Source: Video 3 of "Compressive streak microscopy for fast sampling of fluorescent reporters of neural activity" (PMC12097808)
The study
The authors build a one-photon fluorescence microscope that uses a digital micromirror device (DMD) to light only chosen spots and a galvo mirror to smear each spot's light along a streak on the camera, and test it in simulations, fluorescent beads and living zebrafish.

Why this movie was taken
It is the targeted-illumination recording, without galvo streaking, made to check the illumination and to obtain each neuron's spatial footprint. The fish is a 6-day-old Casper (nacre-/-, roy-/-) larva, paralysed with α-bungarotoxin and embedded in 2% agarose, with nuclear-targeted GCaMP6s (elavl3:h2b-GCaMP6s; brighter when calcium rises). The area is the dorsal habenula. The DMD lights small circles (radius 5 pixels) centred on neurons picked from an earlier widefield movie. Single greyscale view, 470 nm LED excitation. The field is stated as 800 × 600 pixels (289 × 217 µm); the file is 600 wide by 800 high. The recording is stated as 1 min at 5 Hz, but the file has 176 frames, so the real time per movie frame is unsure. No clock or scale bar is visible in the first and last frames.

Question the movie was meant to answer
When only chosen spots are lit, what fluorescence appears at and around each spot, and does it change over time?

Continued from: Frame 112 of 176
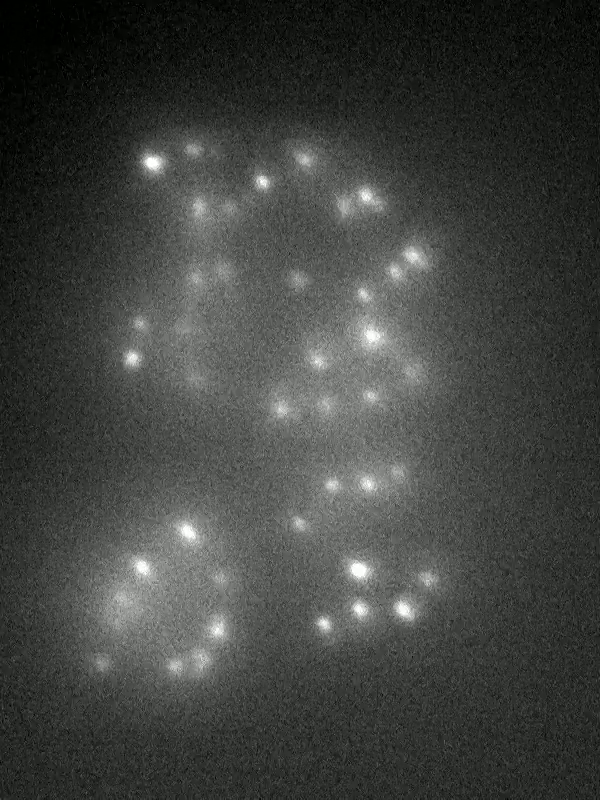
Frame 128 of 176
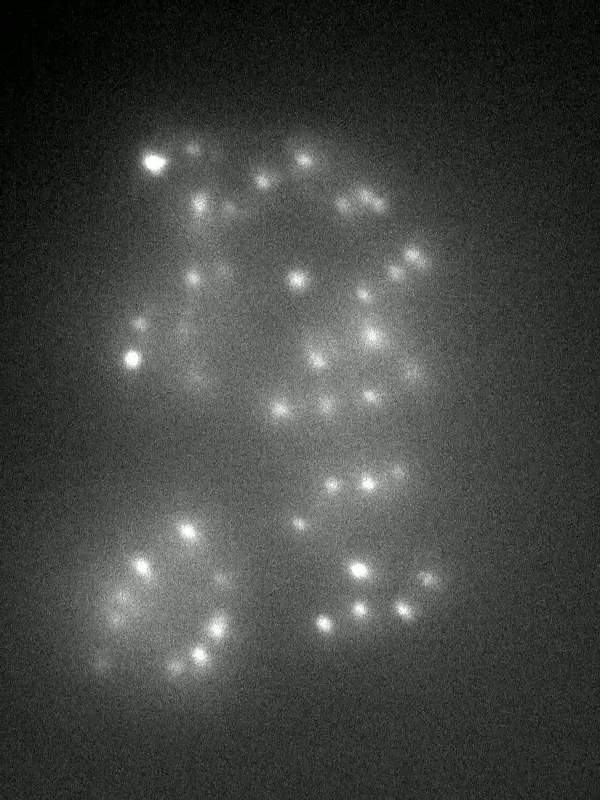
The isolated neuron in the larger habenular group fires again, showing that its long fade nearly to background was mainly reversible calcium decay rather than bleaching. Its nucleus climbs in steps, first over frames 114 to 117 and again around frames 119 to 121, and stays bright through frame 128. These steps and the longer plateau than in its earlier transients suggest repeated bursts. One neuron of the row of three strengthens to about frame 117, and its middle neighbour recovers over frames 123 to 125. On the side away from the very bright inner neuron, one of two close faint neurons rises by frame 120 as its partner fades.

The outer pair on that same side first rises together: one neuron climbs from frame 108 and the other from about frame 112, both to frame 117. Only then does the second fade while the first stays high and gains again from frame 123, so these two cells do not simply alternate. In the smaller cluster, one nucleus of the adjacent pair jumps by frame 123 while its partner stays low, and the neuron next to it strengthens by frame 128. At the far end, the middle of the three crowded nuclei declines, probably by calcium clearance, while one neighbour becomes distinct by frame 125.

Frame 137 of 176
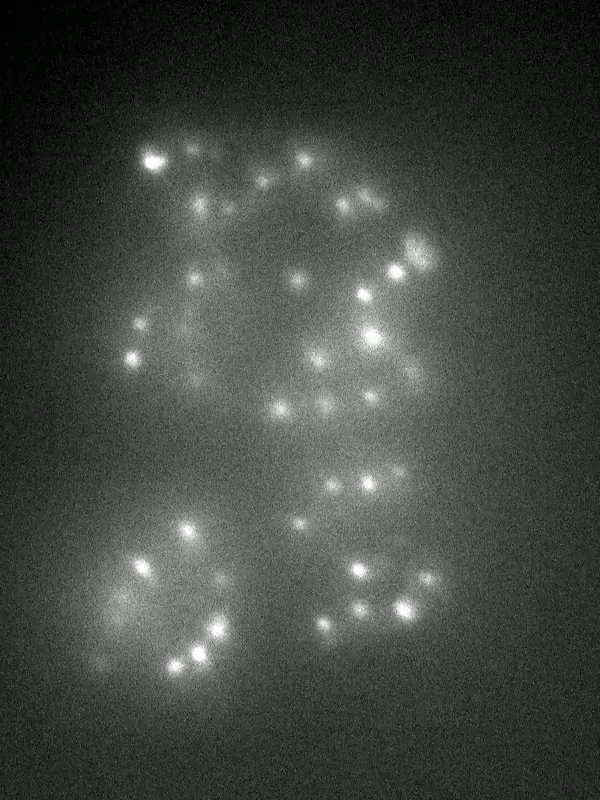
A compact group of habenular neurons along the edge of the larger group now becomes active nearly together. Two close nuclei are little changed through frame 131, jump by 133 and stay bright. The very bright inner neuron beside them climbs more gradually through frame 137. Next to them, the outer-edge pair swells into a broad glow by frames 134 to 135, probably because labelled nuclei out of focus also gain calcium; the authors' widefield recording shows many other active nuclei crowded there, so that spot may mix several cells.

New spike bursts driven by shared input or coupling could explain this grouping. One neuron of the far-end close pair and one near the smaller cluster, probably in the other habenula, rise over the same frames, so any shared drive may extend further. Groups of similar size also rose together around frames 60 and 79, however, so chance overlap among such often-active cells remains possible.

Meanwhile the isolated neuron fades over frames 129 to 135, probably by calcium clearance after its plateau, and a bright neuron on the opposite side dims. In the smaller cluster, one nucleus strengthens by frames 133 to 134 and its faint neighbour jumps by 137, again a staggered local recruitment.

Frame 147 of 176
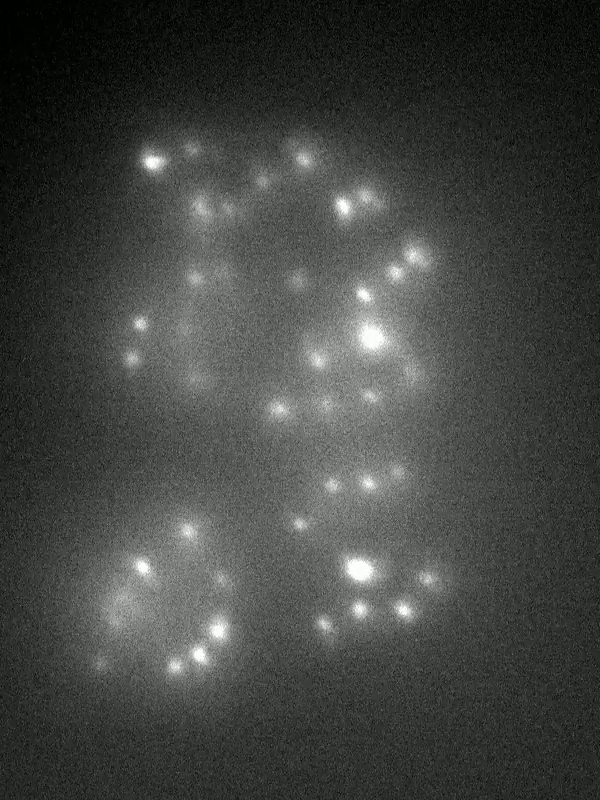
Strong activity now narrows to a few habenular neurons while the co-active group at the edge breaks up. At the end of the larger group nearest the smaller cluster, one already bright neuron climbs steadily from frame 139, most steeply over frames 142 to 144, then levels off. This ramp probably reflects repeated spike bursts that add calcium faster than it is cleared, though display saturation may hide part of the plateau. One nearby nucleus brightens slightly while another dims, so spill or a lamp increase is unlikely.

Along the edge, the very bright inner neuron gains further, but the two nuclei that jumped with it decline and the outer-edge glow shrinks to a compact spot. Their shared onset therefore did not lead to shared duration. Farther along, a single neuron brightens at about frames 144 to 145.

The outer pair on the opposite side swaps back by frame 142, one rising as its partner fades. Habenular neurons can inhibit each other in other recordings (PMC12325729), but this pair rose together around frame 115 and the present fade began before the partner's rise, so independent firing fits at least as well. The isolated neuron and several cells in the smaller cluster dim, probably through calcium clearance.

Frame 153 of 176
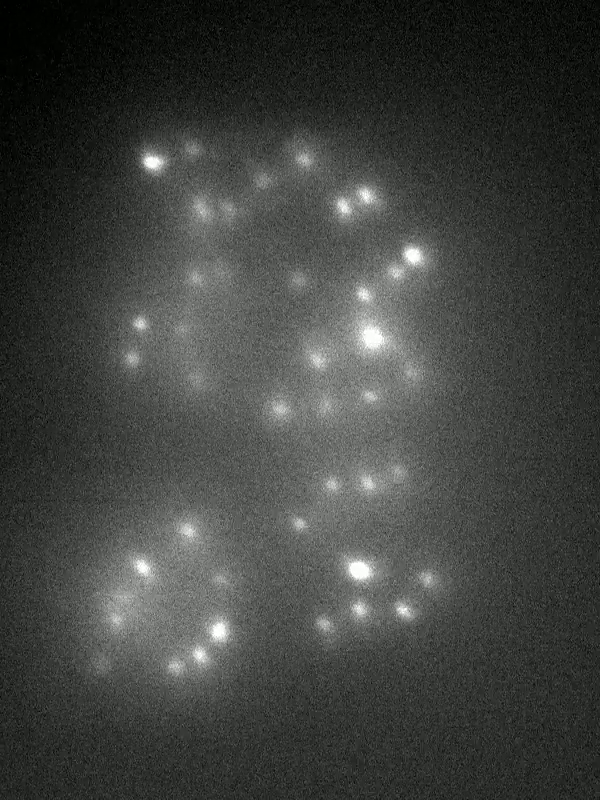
Activity returns to the edge of the larger habenular group, where two neurons fire within a frame or two of each other. The outer-edge nucleus changes little through frame 148, rises over frames 149 to 150 and stays bright. This time it appears as a sharp spot rather than a broad glow, so most of the signal probably comes from one in-focus neuron. In the close pair farther along, one neuron strengthens over frames 149 to 150 while its brighter partner declines until the two nearly match.

Both rises probably follow new spike bursts. The nucleus between them and the inner neuron softens or holds, so any shared input must be selective, and chance overlap remains possible.

In the smaller cluster, a nucleus emerges from diffuse glow by about frames 151 to 152 and one bright neuron strengthens slightly, while its two neighbours fade. Some neurons at the near end also dim, consistent with calcium clearance, perhaps with some bleaching.

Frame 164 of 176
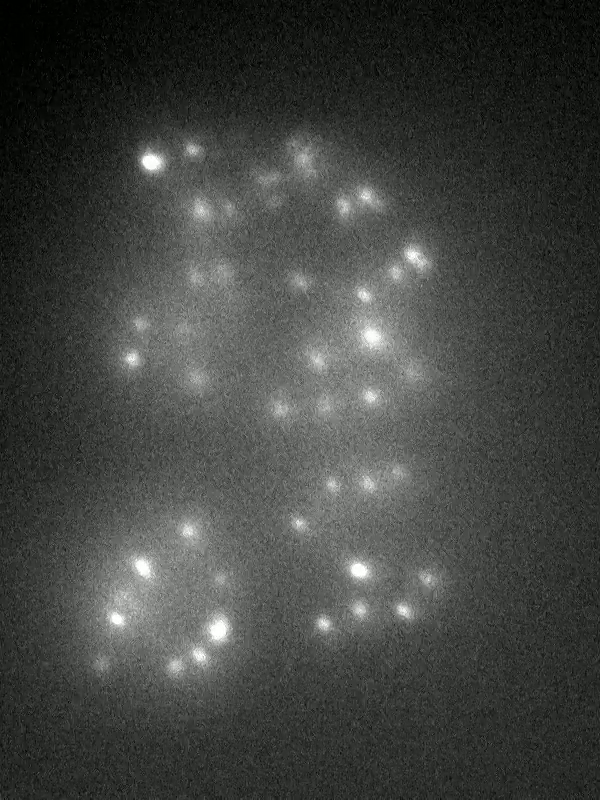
The outer pair of habenular neurons swaps activity again: the long-active nucleus fades gradually while its partner, low through about frame 160, rises by 162 and clearly leads by 164. This further alternation keeps mutual or shared-circuit inhibition plausible, but the fade begins well before the rise, so independent firing fits too.

In the smaller cluster, the nucleus that had emerged from diffuse glow brightens by frame 155, strengthens through 160 and stays high. A bright neuron across the cluster gains by about frames 160 to 162. At the far end, a faint neuron beside the very bright one rises over frames 160 to 164. New spike bursts probably drive these staggered onsets.

The very bright inner neuron and the brightest near-end neuron decline, as expected from calcium clearance, with some bleaching possible. The outer-edge nucleus also dims, and by frame 164 its touching partner becomes distinct, suggesting that the partner is gaining calcium as well as emerging from glare.

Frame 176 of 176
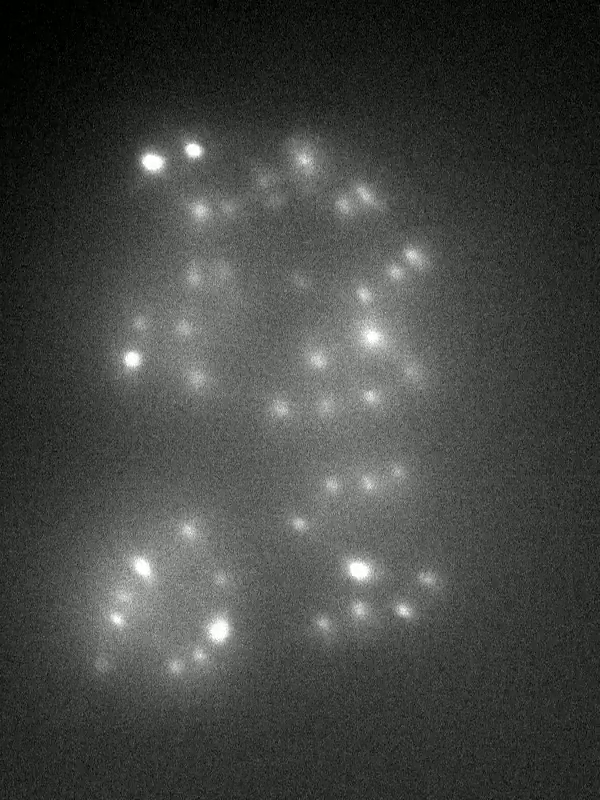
Habenular activity stays sparse and cell-specific to the end of the recording. At the far end, the faint neuron beside the very bright one holds its modest level to frame 169, jumps over frames 170 to 172 and stays bright, probably after a stronger spike burst. In the outer pair, the neuron that had just taken over strengthens further by frames 166 to 168 while its partner stays low, and a faint cell nearby emerges by 167 to 169. On the same side, one neuron of a faint pair jumps at frame 165 and then decays slowly. The brightest near-end neuron rebounds by frame 168, so its earlier decline was mostly reversible calcium decay rather than bleaching. The very bright inner neuron also gains briefly, then falls by 172.

The isolated neuron fades almost to background, and the outer-edge nucleus, one near-end neuron and several cells in the smaller cluster also dim, as calcium clearance predicts. A bright nucleus in that cluster holds beside a fading neighbour, so a general drop in excitation cannot explain these losses, though some bleaching remains possible. The staggered onsets still fit independent firing as well as selective shared input.

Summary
Zebrafish habenular neurons relay forebrain signals to the interpeduncular nucleus. Here nuclear GCaMP6s reports their calcium: spiking lets calcium into the cell and nucleus, and the signal then decays slowly. About forty selected neurons, probably in both habenulae, remained active throughout, but few peaked together. Several rose in the first few frames and others at different moments to frame 22, followed by scattered rises and decays. Many dimmed over frames 46–55, then staggered activity returned by frames 57–62. The middle neuron of the row of three recovered by frame 73 after a long fade. The isolated neuron rose again around frames 46, 62, 72–75, 86, 95 and 115–123, and was nearly at background by frame 176. Loose groups rose together around frames 60, 71, 79 and 133; the last, along the edge of the larger group, broke up by frame 147. Spike bursts and calcium clearance probably explain most changes, with some bleaching possible. The activity could be spontaneous, but the excitation light may contribute, since blue light drives some habenular neurons (PMC5670518). Real times are uncertain.

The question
The movie answers this partly. Lit targets contain roughly nucleus-sized fluorescent spots, about 5 µm wide, with softer halos, and many change over time. The isolated neuron is bright at frame 40, dimmer at 84, bright at 128 and almost gone at 176, while others follow different courses, so a general lamp change or bleaching cannot explain the pattern. The authors' widefield recording of the same field aligns with these spots and shows many active nuclei that are not lit here. A typical spot stands out from its surroundings far more under targeted light, although display scaling prevents an exact comparison.

It does not establish that each spot reports one neuron. In the smaller cluster, broad glow hides nuclei at frames 40 and 84 that are more distinct at 128 and 176. Halos mix scatter with out-of-focus cells, and display saturation hides peaks. The target mask would be needed to measure selectivity.

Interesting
1. In the outer pair on the side away from the very bright inner neuron, the leading cell switches (frames 16–22, 142 and 160–164), which could mean inhibition, known among habenular neurons (PMC12325729). Against this, both cells rose together around frames 112–117 and their traces are nearly uncorrelated overall, so independent firing is at least as likely. Longer recordings, then silencing one cell, would test it.

2. Edge neurons rose together at frames 131–137 but decayed at different times by 147. Shared input with cell-specific firing or calcium clearance could explain this. The rises are sure, but shifting the same traces in time gives comparable local groupings by chance. Repeated recordings, faster voltage imaging and blocking forebrain input could separate these explanations.

3. The isolated neuron's renewed rises came about 9 to 20 frames apart from frames 46 to 115, with a longer, stepped plateau in the last, and then stopped. The uneven spacing fits irregular bursting better than a steady rhythm. It might be intrinsic, as mouse medial habenular neurons fire without synaptic input (PMC5050514). Confidence is low with one cell. Longer recordings at several light intensities, followed by synaptic blockers or patch clamp, would test for rhythm, light effects and intrinsic origin.

